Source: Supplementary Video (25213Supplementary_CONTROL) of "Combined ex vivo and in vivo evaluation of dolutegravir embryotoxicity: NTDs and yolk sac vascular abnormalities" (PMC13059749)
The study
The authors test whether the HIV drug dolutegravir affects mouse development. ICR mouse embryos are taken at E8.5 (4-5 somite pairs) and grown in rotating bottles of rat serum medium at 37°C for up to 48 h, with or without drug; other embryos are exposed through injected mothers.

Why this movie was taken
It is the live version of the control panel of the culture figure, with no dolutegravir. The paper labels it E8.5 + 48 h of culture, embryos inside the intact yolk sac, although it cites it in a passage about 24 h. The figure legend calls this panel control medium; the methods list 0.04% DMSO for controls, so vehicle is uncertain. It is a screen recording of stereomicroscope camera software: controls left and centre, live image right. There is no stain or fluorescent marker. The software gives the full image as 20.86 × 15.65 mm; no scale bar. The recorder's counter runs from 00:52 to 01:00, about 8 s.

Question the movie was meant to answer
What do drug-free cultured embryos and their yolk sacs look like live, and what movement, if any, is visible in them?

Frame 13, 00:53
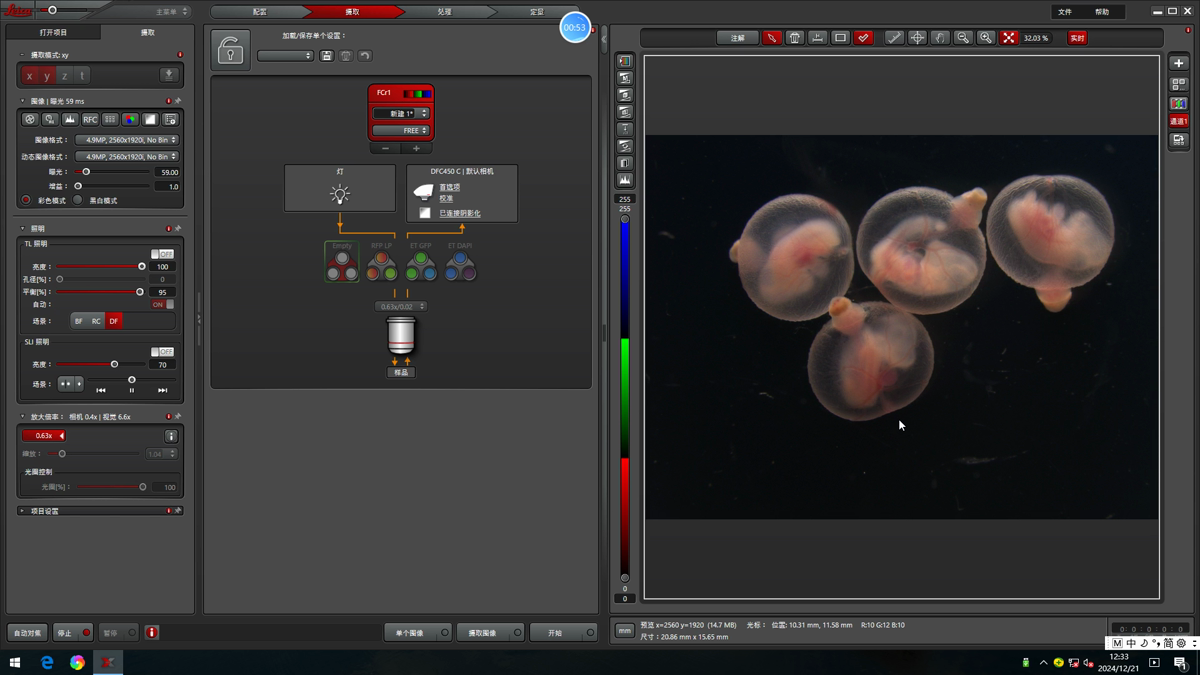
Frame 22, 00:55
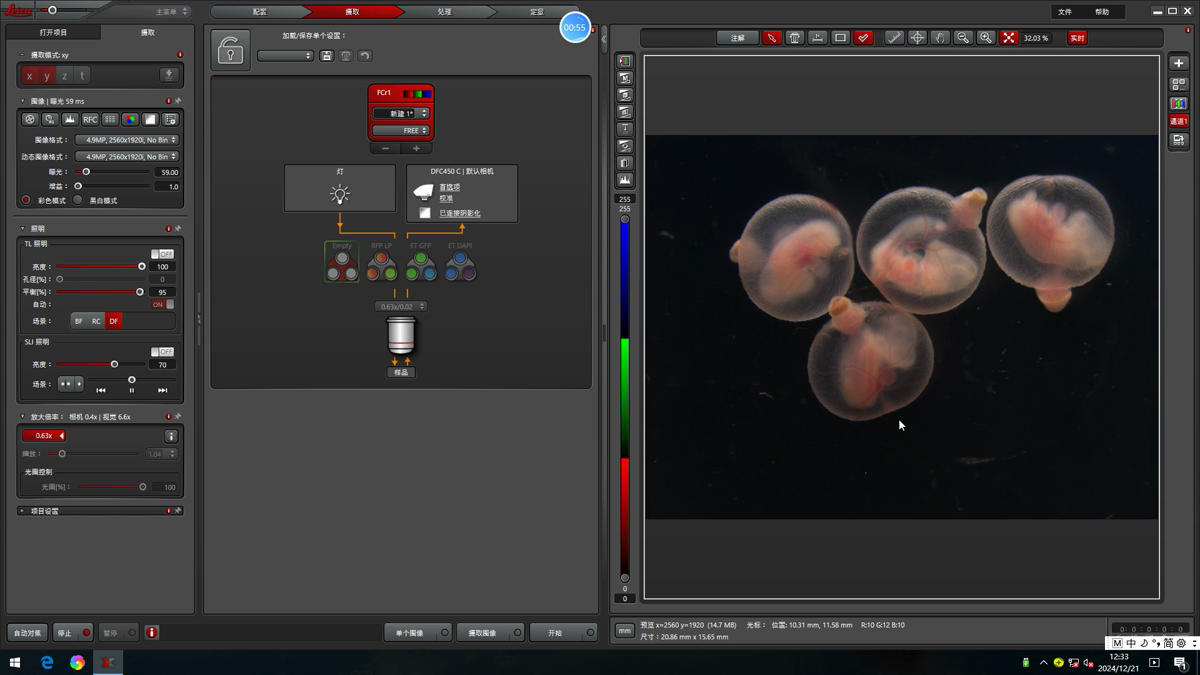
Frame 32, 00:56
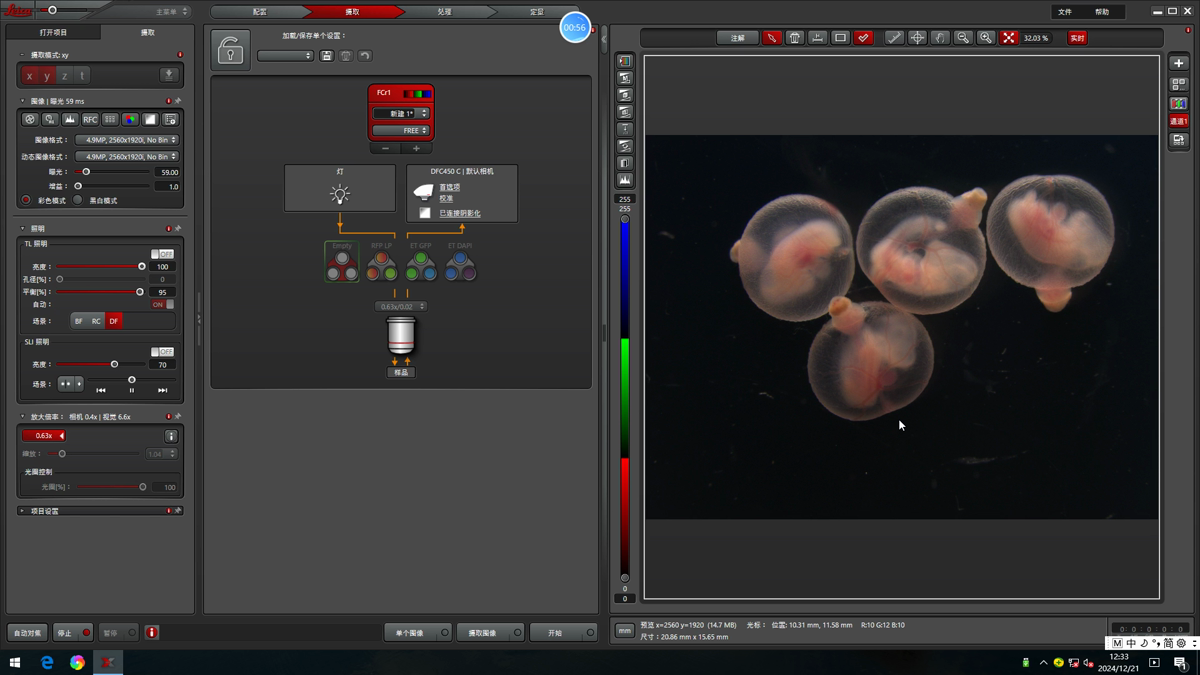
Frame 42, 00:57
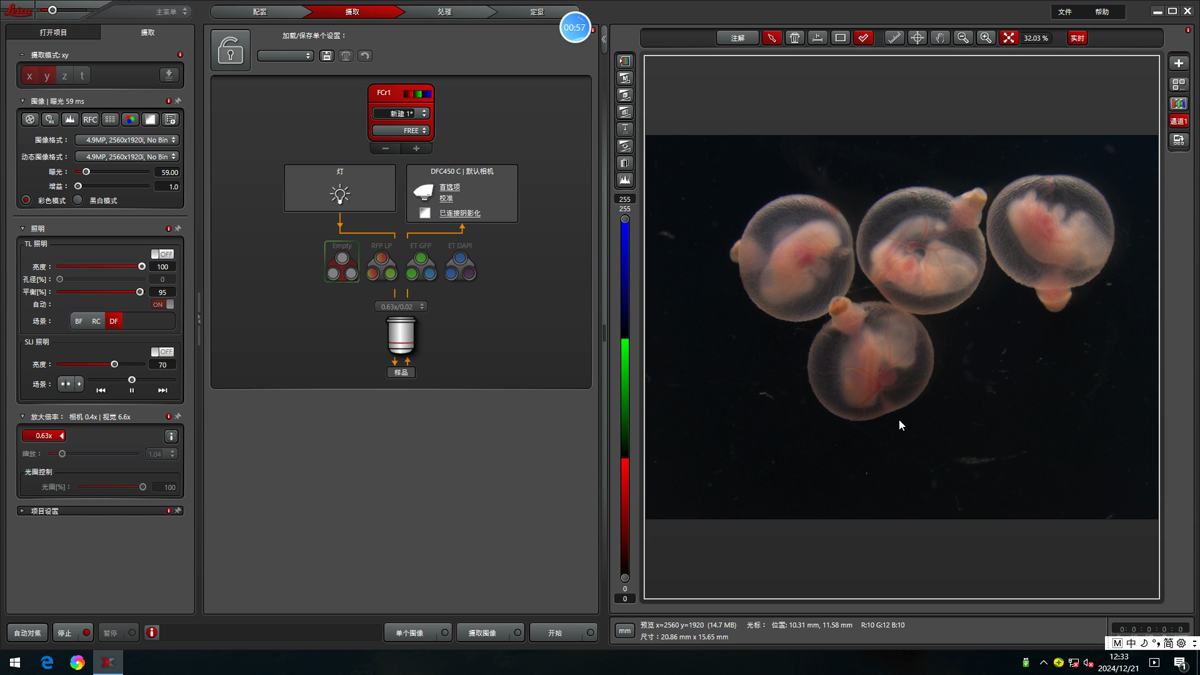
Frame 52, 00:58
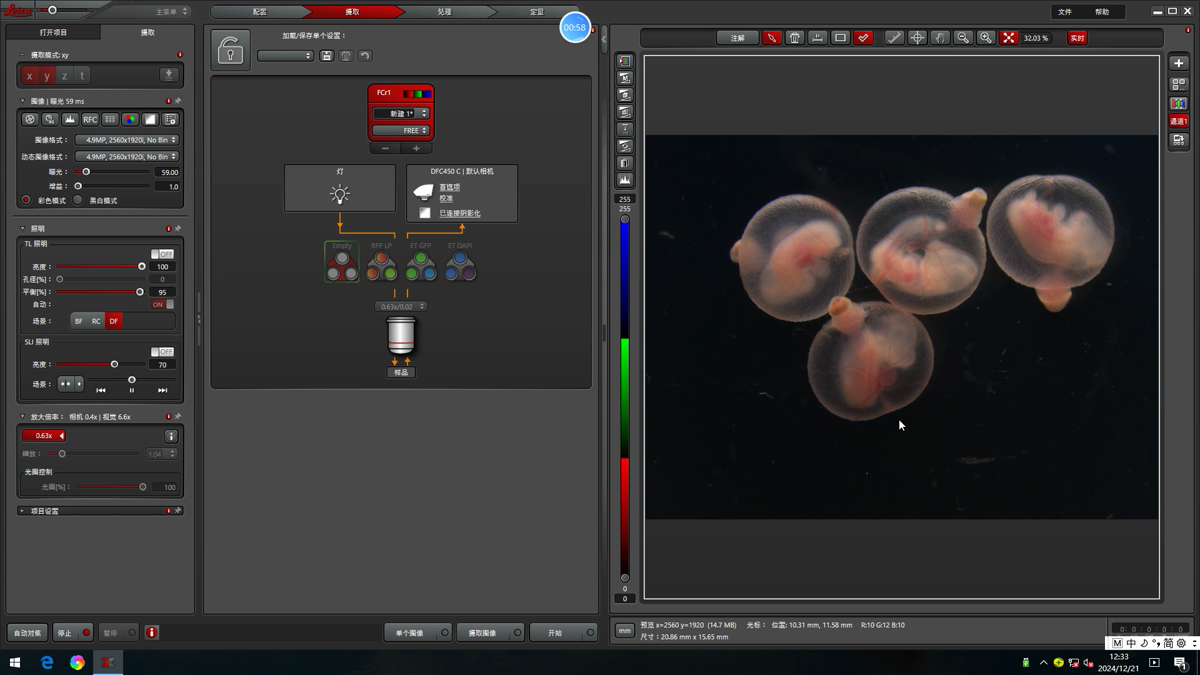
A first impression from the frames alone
A control heart contracts once, then stays full for about 6 s while neighbouring hearts beat. Seen: the red bulge blanches and draws in once at about 00:54 while the adjoining head and trunk barely shift, regains colour, and does not contract again before 01:00. Two neighbours in the same dish keep beating at about 92 and 103 per minute. Inference: this heart is excitable and can contract, but its pacemaker fires rarely or conduction to this chamber is blocked. A pause of this length in a drug-free embryo matters because a similar heart in a treated embryo could be mistaken for a drug effect.

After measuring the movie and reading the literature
A control embryo's heart beat only once
In one 8-second clip of four control mouse embryos, one of the four hearts emptied once and then stayed full and still for about 6 seconds while two others beat steadily; the cause cannot be read from the clip.

Cause and mechanism cannot be tested in this clip: there is one movie, 8 s long, with no record of stage temperature, gas or time out of culture, and the chambers are not resolved. What follows is one embryo in a dish of four.

The observation holds. In 1 of 4 control embryos the red heart bulge shrinks and pales once, from frame 16-17 to a peak at 18-19, and is nearly refilled by 24-26. Its blood-red area falls by about a third. The embryo does not move, and small colour changes follow in head and trunk, as expected if blood was pushed out (inference). The heart then stays still to the end, about 6.2 s after onset. Copies of its own beat at 2% size would have been detected. Two of the four hearts beat at about 91 and 101 per minute in the same frames, so the recording itself was not frozen. The signal does not return fully to its starting level.

The fourth, left heart was missed by the first reader. It makes two large contractions about 4.2 s apart. Between them a weak ripple near 100 per minute is confined to the heart, stronger than in all 320 control patches late in the clip but not significant early. It might be an atrium with dropped ventricular beats or weak ventricular beats; the timing does not favour the atrium. Late in the clip it is in step with the right heart, early in opposite step, which argues against simple leakage.

The interpretation is partly supported. The lower heart is excitable and ejects. Pacemaker silence and blocked conduction both remain open; a test at its presumed atrium found no rhythm, which leans weakly against block. Forceps pass over it 1.3 s before the beat, so an evoked beat is also possible. Handling and imaging outside warm, gassed culture is the likeliest background, but two regular neighbours speak against a uniform effect, and the link is untested.

The paper does not report this. All six figures and the supplement were opened; none plots rhythm. The supplement calls contractions strong and regular, which fits two of the four hearts.

The nearest opened paper already lists slow or infrequent heartbeat as a poor-circulation score in mouse embryo culture. What remains is one measured pause in a blood-filled control heart. It is a caution about short clips, and gives no rate of such pauses in control embryos.

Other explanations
1. Conduction block with atrium still firing (lower heart about 25%). For: only by analogy with the left heart, 1 of 4, whose late small ripple at about 100/min lies under rare large beats. Against: no ripple at the lower heart's presumed atrium at a sensitivity that would show the left heart's. Even in the left heart, ventricle-rim signal leads the presumed atrial patch by about one frame, the ripple has the sign of a weak contraction, and chambers are not resolved.
2. Forceps or medium shear evoked the one beat in an otherwise silent heart (about 20%). For: forceps overlie this embryo in frames 3-5; the beat starts about 1.3 s later. Against: long delay (inference), shift no more than 0.1 px. Not testable further.
3. Refresh fault, compression or splice (<2%). Against: graded, local, neighbours and counter run on.
4. Regular small ventricular beats hidden by orientation (<3% for the visible chamber); 2% copies would be seen. Hidden atrial motion is not excluded.
5. Dying embryo (about 20%, overlaps the best explanation). Against: full ejection and refilling, blood-filled vessels. Later survival unknown.
6. Vehicle effect (<10%). Legend separates CON from DMSO but Methods list 0.04% DMSO for controls; no comparison movie.
7. Left ripple is leakage from the right heart. For: in the late window it is in phase with the right heart (r 0.78 at lag 0) with nearly the same period. Against: in the early window r is -0.72 at lag 0, so phase is not locked, and the ripple is confined to the heart. Unlikely but not excluded for the late window alone.

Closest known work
Nearest opened: PMC6778057, mouse whole embryo culture from E8.5; 'slow or infrequent heartbeat' is part of circulation score 0. Same: infrequent beating is a recognised state of cultured mouse embryos. Differs: there it goes with no visible blood islands or blood movement. What is left as new: one measured example of a 6-s pause in a blood-filled heart that can still eject, labelled control, beside regular neighbours.
PMC3229565 (opened): untreated cultured E9.5 embryos average 109/min; 2% oxygen lowers this by 15.8%. Same: environment slows the heart. Differs: no multi-second pause in the passages read.
PMC5835481 (opened): rat control embryos regular; dofetilide gave about 40% slowing and missed beats 'suggestive of atrioventricular blockade'. Differs: drug-induced, rat.
PMC5715694 (opened): review; sensitivity to anoxia, temperature and contact. It cites Chen et al. 2010, AV conduction and arrhythmias at the initiation of beating in embryonic mouse hearts, probably the nearest prior work on embryonic mouse arrhythmia; title seen only, not opened.
PMC7712379 (opened): OCT heart imaging kept at 37°C and 5% CO2; no pauses in the passages read.
PMC2890593 (opened): nothing relevant found.
PMC3936829 (abstract only): medaka heartbeat at low temperature.

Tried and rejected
Refresh or splice fault: rejected. Drift or forceps displacement as the cause of blanching: rejected. Hidden regular ventricular beats in the lower heart: none, limit about 2%. Atrial rhythm in the lower heart: a faint spot near (868,382) in a check did not survive a wider scan or the patch test. Rigid-motion correction of the lower heart discarded because it added variance in the bulge. Left ripple as an always-present rhythm: came out against for the early window (74 of 320 control patches have higher R2), though the presumed atrial patch there has R2 0.72 at period 4.6 frames. Left ripple as leakage: trunk motion correlates 0.11-0.22 with the centre heart; in the late window it is in phase with the right heart (r 0.78) but reversed in the early window (r -0.72). The shuffle p-value in a check ignores autocorrelation and is replaced by the 320-patch control. Calling the ripple atrial: not accepted. All ten literature searches used; none returned this event.

